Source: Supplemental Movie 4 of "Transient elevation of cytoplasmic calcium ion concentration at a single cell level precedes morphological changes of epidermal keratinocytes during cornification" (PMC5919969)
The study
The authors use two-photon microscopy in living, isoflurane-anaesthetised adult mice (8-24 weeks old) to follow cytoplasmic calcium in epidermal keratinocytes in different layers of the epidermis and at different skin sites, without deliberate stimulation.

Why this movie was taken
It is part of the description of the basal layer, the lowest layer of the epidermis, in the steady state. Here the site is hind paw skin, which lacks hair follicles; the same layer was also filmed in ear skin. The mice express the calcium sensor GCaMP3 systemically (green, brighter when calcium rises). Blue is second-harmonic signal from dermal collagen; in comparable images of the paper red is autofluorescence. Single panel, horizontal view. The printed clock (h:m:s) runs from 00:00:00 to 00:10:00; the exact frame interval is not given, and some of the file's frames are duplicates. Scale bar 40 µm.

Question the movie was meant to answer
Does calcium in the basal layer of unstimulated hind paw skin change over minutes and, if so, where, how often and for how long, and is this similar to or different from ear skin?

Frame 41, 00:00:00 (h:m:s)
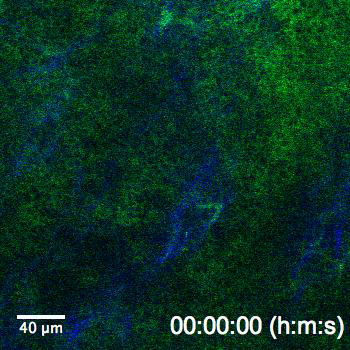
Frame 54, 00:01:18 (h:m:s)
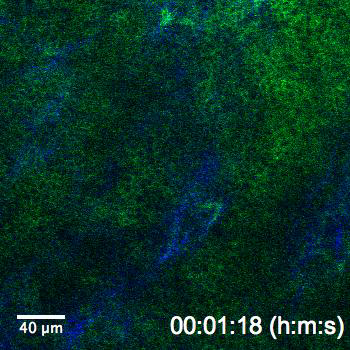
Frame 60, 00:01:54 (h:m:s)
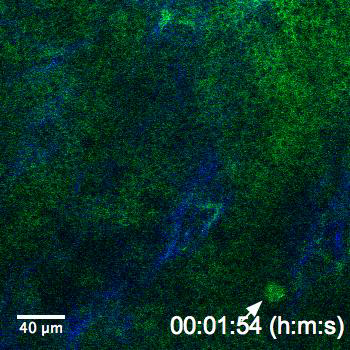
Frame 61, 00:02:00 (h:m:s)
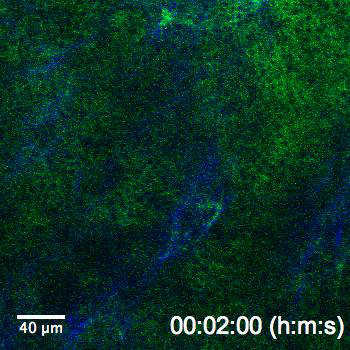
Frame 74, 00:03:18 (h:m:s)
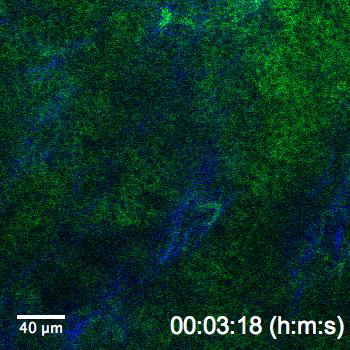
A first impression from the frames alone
The strongest pulse may be a small synchronous group or an unusually large cell, not one ordinary basal cell. Seen: one profile about 14 µm wide (about 160 µm²) goes from rest to about 2.6 times rest and back across three views 6 s apart. It is nearly twice the 90 µm² average area per cell used in the notes. The notes also give a nuclear spacing of 7-8 µm, which with close packing implies only about 50 µm² per cell. On that figure the footprint could hold about three cells, and the 800-cell count may be too low. Inference: either two or three neighbours fired within the same 6 s, a hidden example of local sharing that the notes say is absent, or one large cell did, possibly one late in the cell cycle. Ear-skin work linking G2 cells to basal calcium activity makes the second option worth testing.

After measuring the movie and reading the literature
Brightest paw-skin calcium flash exceeds one cell
In one image of one movie, the strongest calcium flash in resting mouse paw skin covered about two cells' worth of tissue; it could be a small group of neighbours firing together or one large cell, and the images cannot settle which.

What cannot be shown comes first: this is one event in one frame of one paw movie, without membrane, nuclear or cell-type markers, so neither the number nor the kind of cells is established.

The flash is real. In frame 60 alone, a compact profile beside a collagen strand rises to 2.55 times rest and is back at rest 6 s later. Surrounding tissue is in its usual place once the drawn arrow is masked, and frames are not duplicated. With the bar read correctly its half-maximum area is 166-182 µm².

Averaging the other 100 frames reveals keratinocytes as rings around dark nuclei, one nucleus per 81-88 µm². The flash thus covers about two cells' worth of tissue. The first reader's 50 µm² per cell, taken from spacing, does not hold.

A group is slightly favoured. Two nucleus-like minima lie inside the outline at rest, and the rise is weaker at both (P = 0.02, after looking). But random patches of this size usually hold about two nuclei, and a stricter count finds one. In ear movies about 43 of 668 sites are this large or larger.

The strongest argument for one large or foreign cell was an even, round profile: compared with ear clusters at paw noise, 0 of 23 were as even. I then tested whether paw is simply less sharp. Its resting nuclei are fainter than in two of three ear movies, and after blurring ear templates to about that contrast 12 of 23 match. Evenness therefore no longer separates the readings. Roundness still does to a degree: no template reaches it, and only 2-4% of realisations are as even, round and large together.

The G2 suggestion is not testable here. Basal nuclei lack the sensor, and single-cell models with a central nucleus predict a darker core than seen, though an off-centre nucleus could escape.

If it is a group, it is ordinary: the source reports clusters as rarer in paw than ear, and PMC10140546 finds about 31% of ear events are local clusters. If it is a large cell, the nearest precedent is the authors' uncharacterised oval cell, which is bright continuously rather than briefly. What remains new is the measured size and shape of one paw event. My estimates are 50% group, 25% other or out-of-plane cell, 20% large keratinocyte, 5% artefact.

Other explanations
1. One large non-keratinocyte or an out-of-plane cell at the dermal border (about 25%). For: roundness; sensor expressed in all tissues; the resting bright spot adjoins a strand along collagen; the authors describe rare large oval GCaMP3-high cells and suspect dermal cells. Against: strand and connecting arm did not brighten (z 0.6 and -1.6); the authors' cell is continuously bright; the even interior, earlier my main support, is largely explained by lower paw resolution.
2. One unusually large basal keratinocyte (about 20%; a G2 cell specifically under 5%, untestable here). For: 81 of 135 single-cell-sized ear templates are as even, 40 also convex, though these are smaller (75-130 µm²). Against: simulated single cells with a central nucleus have a darker core than observed (core/mid 1.07; P at most 0.005), although the dip test alone does not reject weak nuclei (contrast 0.6: P = 0.08; 0.8: P = 0.66), and an off-centre nucleus could escape. Mitotic basal cells do not spike in ear.
3. Artefact or passing blood cell (about 5%). Motion and duplicates excluded; a passing cell is not, but an unsmeared 15 µm profile makes it unlikely (inference). Laser-evoked clusters rise steeply only above about 120 mW in ear; the stated power is 38.8 mW; paw was not tested.

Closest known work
PMC5919969 (source, opened): clustered spikes lasting seconds in ear, rarer in paw. Same if this is a group; left as new: only the size and shape of one paw event.
PMC10140546 (opened, passages): nearest independent result. Ear basal layer, nuclear label: 65.9% of events single cells, 31.3% local clusters, mostly 1-10 cells; G2 cells needed for normal signalling; mitotic cells silent. Same kind of local sharing; differs in site (ear only) and sensor.
PMC5033459 (opened, passages): hind-paw basal nuclei in vivo, density correlates with epidermal thickness; no calcium.
Searches for calcium in paw keratinocytes or in non-keratinocyte skin cells in vivo gave nothing closer (titles and openings only; not proof of absence).

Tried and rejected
Even interior as evidence for a different cell: weakened by my own follow-up. Resting nuclear contrast is 0.80 in paw but 0.75 and 0.70 in ear movies 2 and 5 after 1 px blur (0.70, 0.64 raw); ear movie 1 is already poorer (0.85). After total blur 1.8 px, 12 of 23 ear templates match. The blur match is approximate.
Rise versus resting pattern: raw r = 0.60, P = 0.001, but r = 0.17, P = 0.24 after subtracting rest; not used.
Local correlation drop 0.735: the drawn arrow; gone when masked.
Core/rim ratio over ear sites: unreliable for small footprints.
Simulations: evenly filled and weak-nucleus one-, two- or three-cell profiles fit on dip and evenness; contrast 0.4 or darker does not.
Two of 41 ear footprints of 140-240 µm² are as even (dip 0.74, 0.75), both irregular.
Pre/post change: none (39.6 vs 40.4; pattern r = 0.97).
Movie 3 areas: wrong bar length, discarded.

